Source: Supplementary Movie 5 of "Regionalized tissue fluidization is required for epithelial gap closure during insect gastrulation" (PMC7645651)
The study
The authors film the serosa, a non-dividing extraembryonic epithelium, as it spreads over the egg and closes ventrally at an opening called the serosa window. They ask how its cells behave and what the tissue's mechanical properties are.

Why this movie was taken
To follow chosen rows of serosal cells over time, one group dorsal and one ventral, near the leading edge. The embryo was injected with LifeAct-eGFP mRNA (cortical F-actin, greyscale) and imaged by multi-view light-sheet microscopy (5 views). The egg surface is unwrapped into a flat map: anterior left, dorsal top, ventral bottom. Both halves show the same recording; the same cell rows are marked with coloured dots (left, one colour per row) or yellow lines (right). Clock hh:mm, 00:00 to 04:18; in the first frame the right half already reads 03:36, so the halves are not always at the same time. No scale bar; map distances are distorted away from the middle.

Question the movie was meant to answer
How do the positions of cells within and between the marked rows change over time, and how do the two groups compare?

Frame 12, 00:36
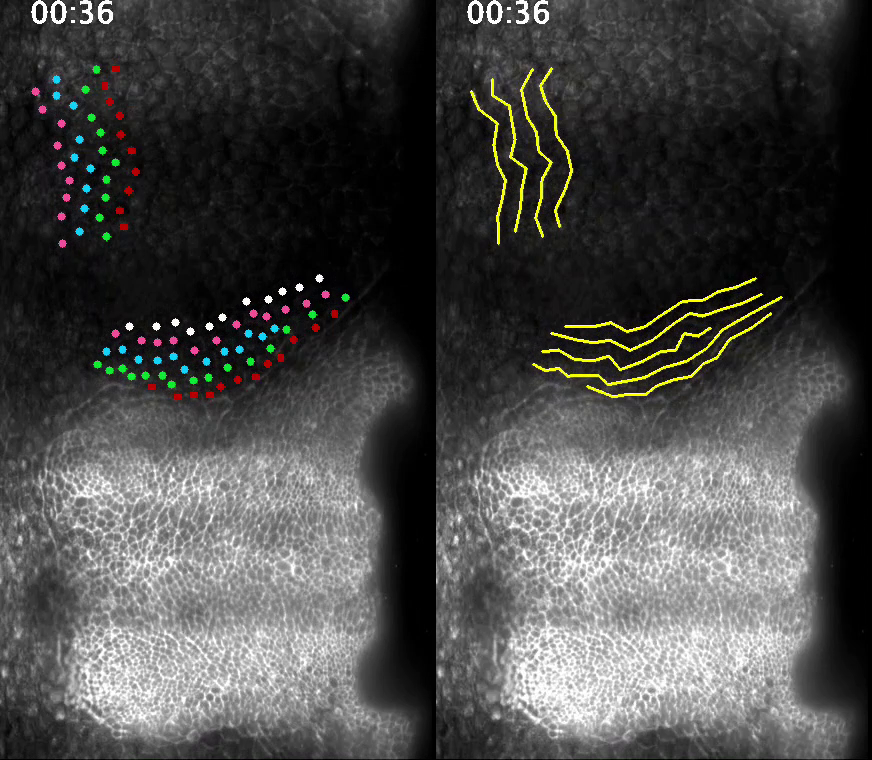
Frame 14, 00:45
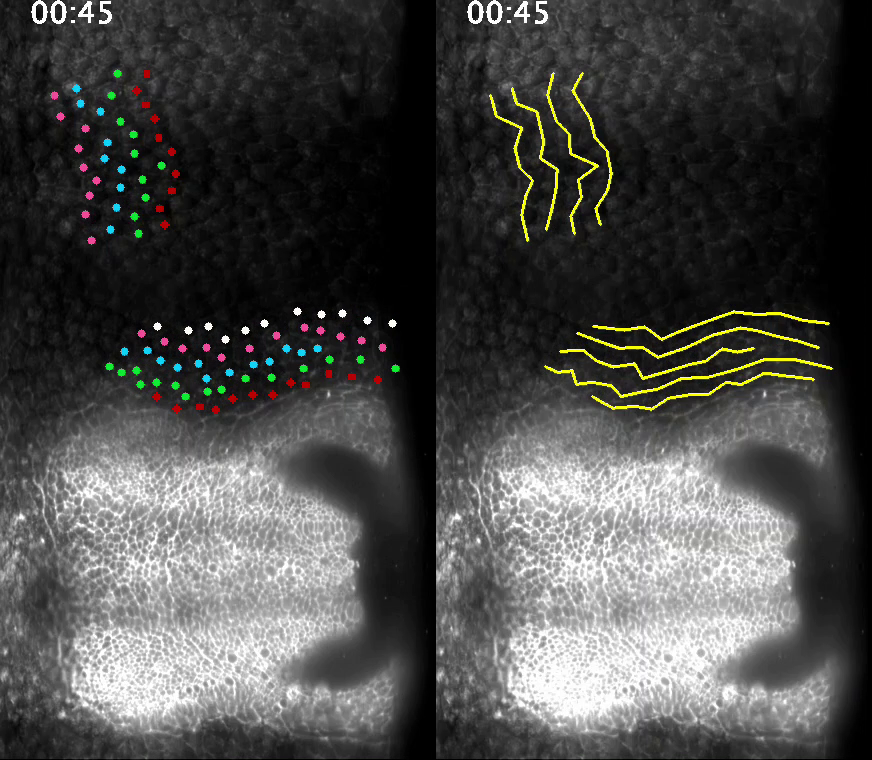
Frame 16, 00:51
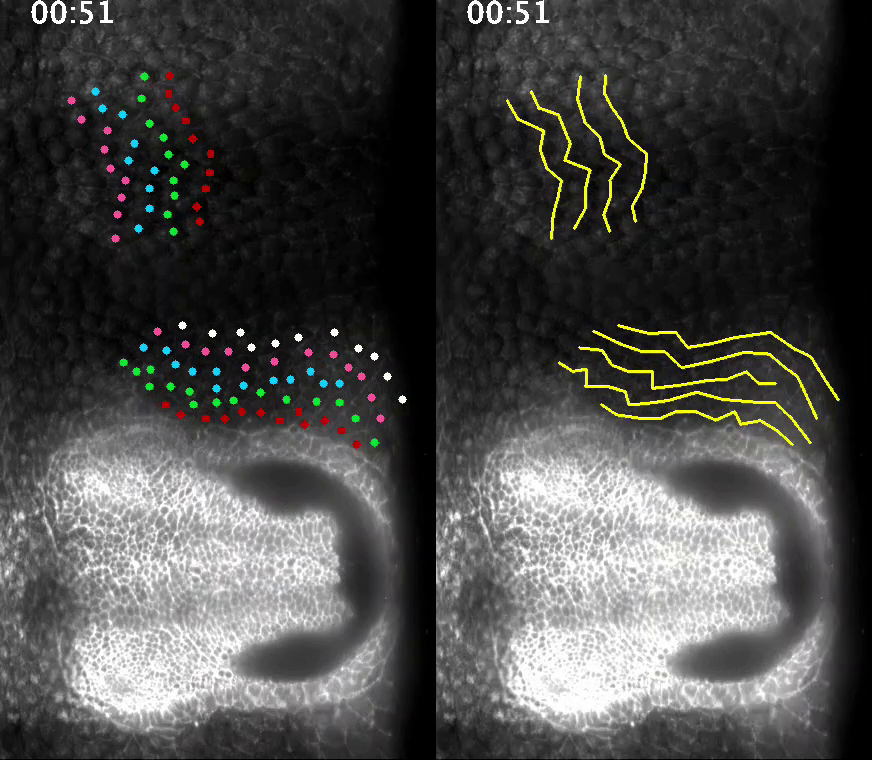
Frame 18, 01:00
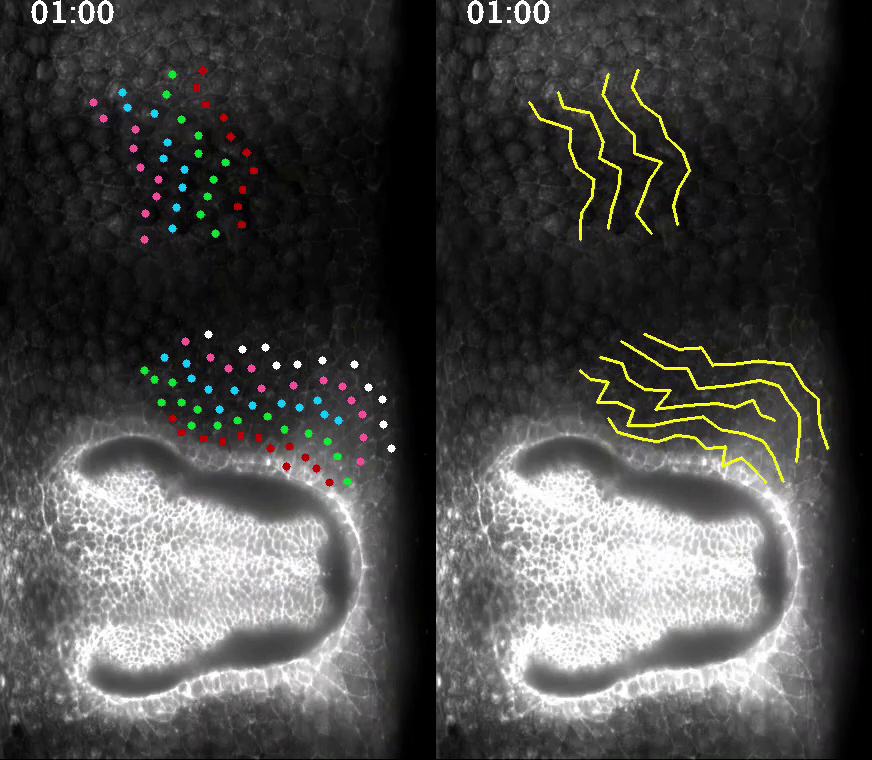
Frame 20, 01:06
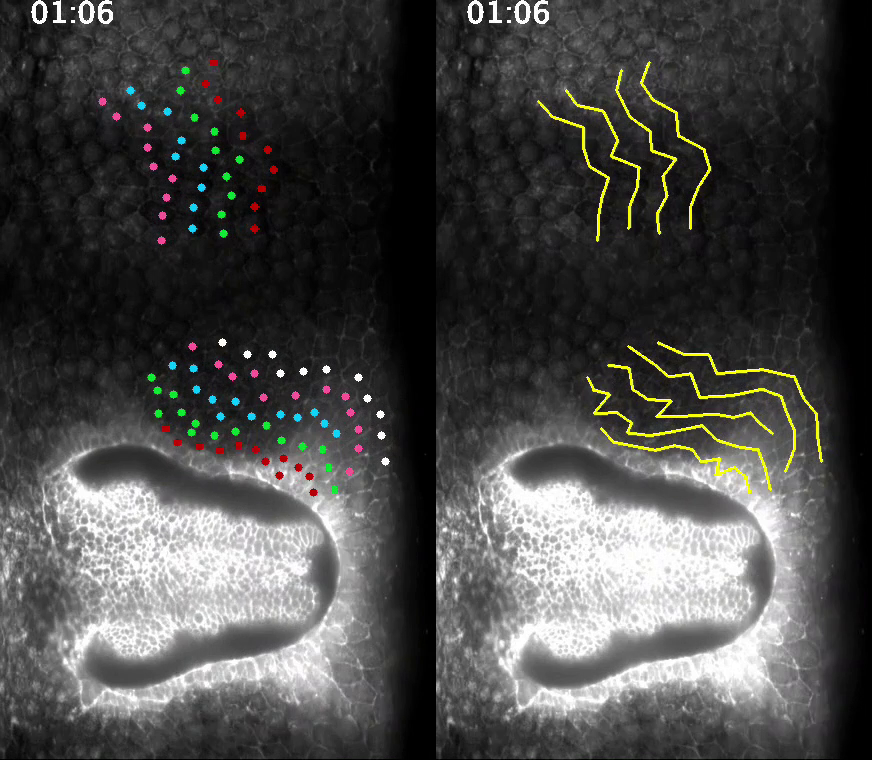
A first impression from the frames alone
The ventral serosa switches from stretching to convergence as the fold becomes a nearly complete ring. Seen: ventral rows lengthen until about 00:45. The innermost begins to shorten by 00:51, and all five shorten by 01:00. In the same interval the head grooves join the posterior horseshoe, so dark grooves border the rudiment on all sides except anteriorly. Inference: closing the fold into a near-complete contour may turn a sheet being pulled posteriorly into one with a shrinking perimeter, so rearrangement would be triggered by geometry or by a newly continuous contractile rim. Alternative: the posterior cells simply reach the pole and reverse direction, and the ring is coincidental.

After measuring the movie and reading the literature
Beetle membrane edge shortens after rounding the pole
In one beetle egg, marked cell rows of the outer membrane switched from lengthening to shortening as they rounded the rear pole, before the groove around the embryo became a ring, so joining of the ring did not start the switch; lengthening over the pole followed by shrinkage of this edge was already published.

The untested part first: no movie here cuts the rim or blocks the head folds, and only one embryo has tracked rows. What follows concerns the order of events; cause is inferred.

The beetle's serosa is drawn backward over the yolk, rounds the posterior pole and closes ventrally. The first reader saw ventral rows of marked cells stop lengthening and begin to shorten, and asked whether joining of the dark grooves into a near-ring triggers this.

The switch is real in 4 of 4 rows tracked. End-to-end extent peaks at 00:45 in the two innermost rows, 00:48 in pink and 00:51 in cyan, whatever ellipsoid is used to correct the map. The white row was only partly detected. Contour length does not fall in every row, because rows zigzag. Shortening is mainly posterior in the two innermost rows, but not in cyan.

The proposed trigger comes too late. At 00:51 there is only a posterior horseshoe; head grooves are visible at 00:54 and join it by 01:03. By 00:54 the four rows had already lost 13-43% of their shortening to 01:24. The rest comes later, so a helping role for the ring is not excluded, although neighbour change shows no sustained rise at joining. What matches the peak is the turn of the rows' posterior ends: 4 of 4 turn within one frame of it.

Other wild-type embryos agree in order. In Movie 2 the modelled edge length peaks at about 03:45, while crossing the pole, before joining at 04:15-04:30; without the estimate for the hidden stretch the peak is 03:15. In Movie 3, 3 of 3 lateral tracks turn before the grooves join. The Tc-zen1 knock-down is no test: on close view it forms no lasting ring, and it lacks the cable. I withdraw my earlier use of it.

The pattern is in print. Benton and colleagues tracked rows of serosal cells in 2019 and reported that the boundary lengthens over the posterior pole, adding cells posteriorly, then shrinks to nothing as cells leave along its length. The source paper says the actomyosin cable lengthens until the pole is reached and then shortens to zero. All five main figures were viewed; Supplementary Fig. 6D could not be shown. Only the minute-scale timing in one embryo, and the negative result on the ring, are additional. Whether geometry or cable tension drives shortening cannot be told here.

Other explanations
(a) Joining of the grooves starts the switch: under 5%. Against: 4 of 4 rows had peaked, and had lost 13-43% of their shortening, before joining; 3 of 3 Movie 3 tracks turn earlier.
(b) Joining does not start but speeds or sustains shortening: about 10%. For: most shortening falls after 00:54, and cyan does most of its shortening around or after joining. Against: the fastest compression of the posterior third along the map's long axis is at 00:45-00:51, and neighbour change has no sustained rise at joining.
Tc-zen1 RNAi does not decide this. On close view its head grooves and horseshoe touch on one side at frame 96, separate again, and do not form a lasting ring up to frame 142. I withdraw my earlier reading that a ring forms there. No ring and no closure is what (a) or (b) would also predict, but the cable is absent too.
(c) Rising cable tension or cell eviction drives shortening, whatever the groove shape: compatible with the order of events and not separable here; myosin is not labelled. The paper reports rising tension.
(d) Map distortion: about 5%; peak times unchanged under four ellipsoid corrections.

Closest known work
PMC6794076 (Benton et al. 2019, eLife; section opened) is the nearest. It tracks rows of serosal cells parallel to the boundary and reports: stages 1-3, the boundary lengthens as it moves over the posterior pole, with cells added to its posterior half and leaving it more anteriorly; stages 4-5, it shrinks to nothing and cells leave along its whole length; intercalation also occurs away from the boundary, with rosettes. Same: row design, stretch then shrinkage, rearrangement. Differs: stage-level timing, no row-length curve, no test against joining of the grooves.
PMC7645651 (source; opened): cable lengthens to the pole, then shortens.
PMC6047830 (Benton 2018; keyword passages opened): window closure appears to involve a cable; no timed switch.
PMC6231767 (Megaselia; abstract opening only): different fly.
Left as new: only the minute-scale timing in one embryo and the negative result on the ring.

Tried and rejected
Nearest-assignment tracking and automatic white-dot counting were unreliable (false detections in bright tissue; 9-11 dots by frame). Path length was rejected as the switch measure because zigzagging raises it. The first Movie 2 segmentation was noisy, so it was redone with a chord estimate for the hidden stretch. The single-threshold groove contour splits the ring at the posterior corners, so joining was judged from the lateral dark profile and by eye. Use of Tc-zen1 RNAi as evidence against ring shape was withdrawn after a close look. Supplementary Fig. 6D could not be displayed.

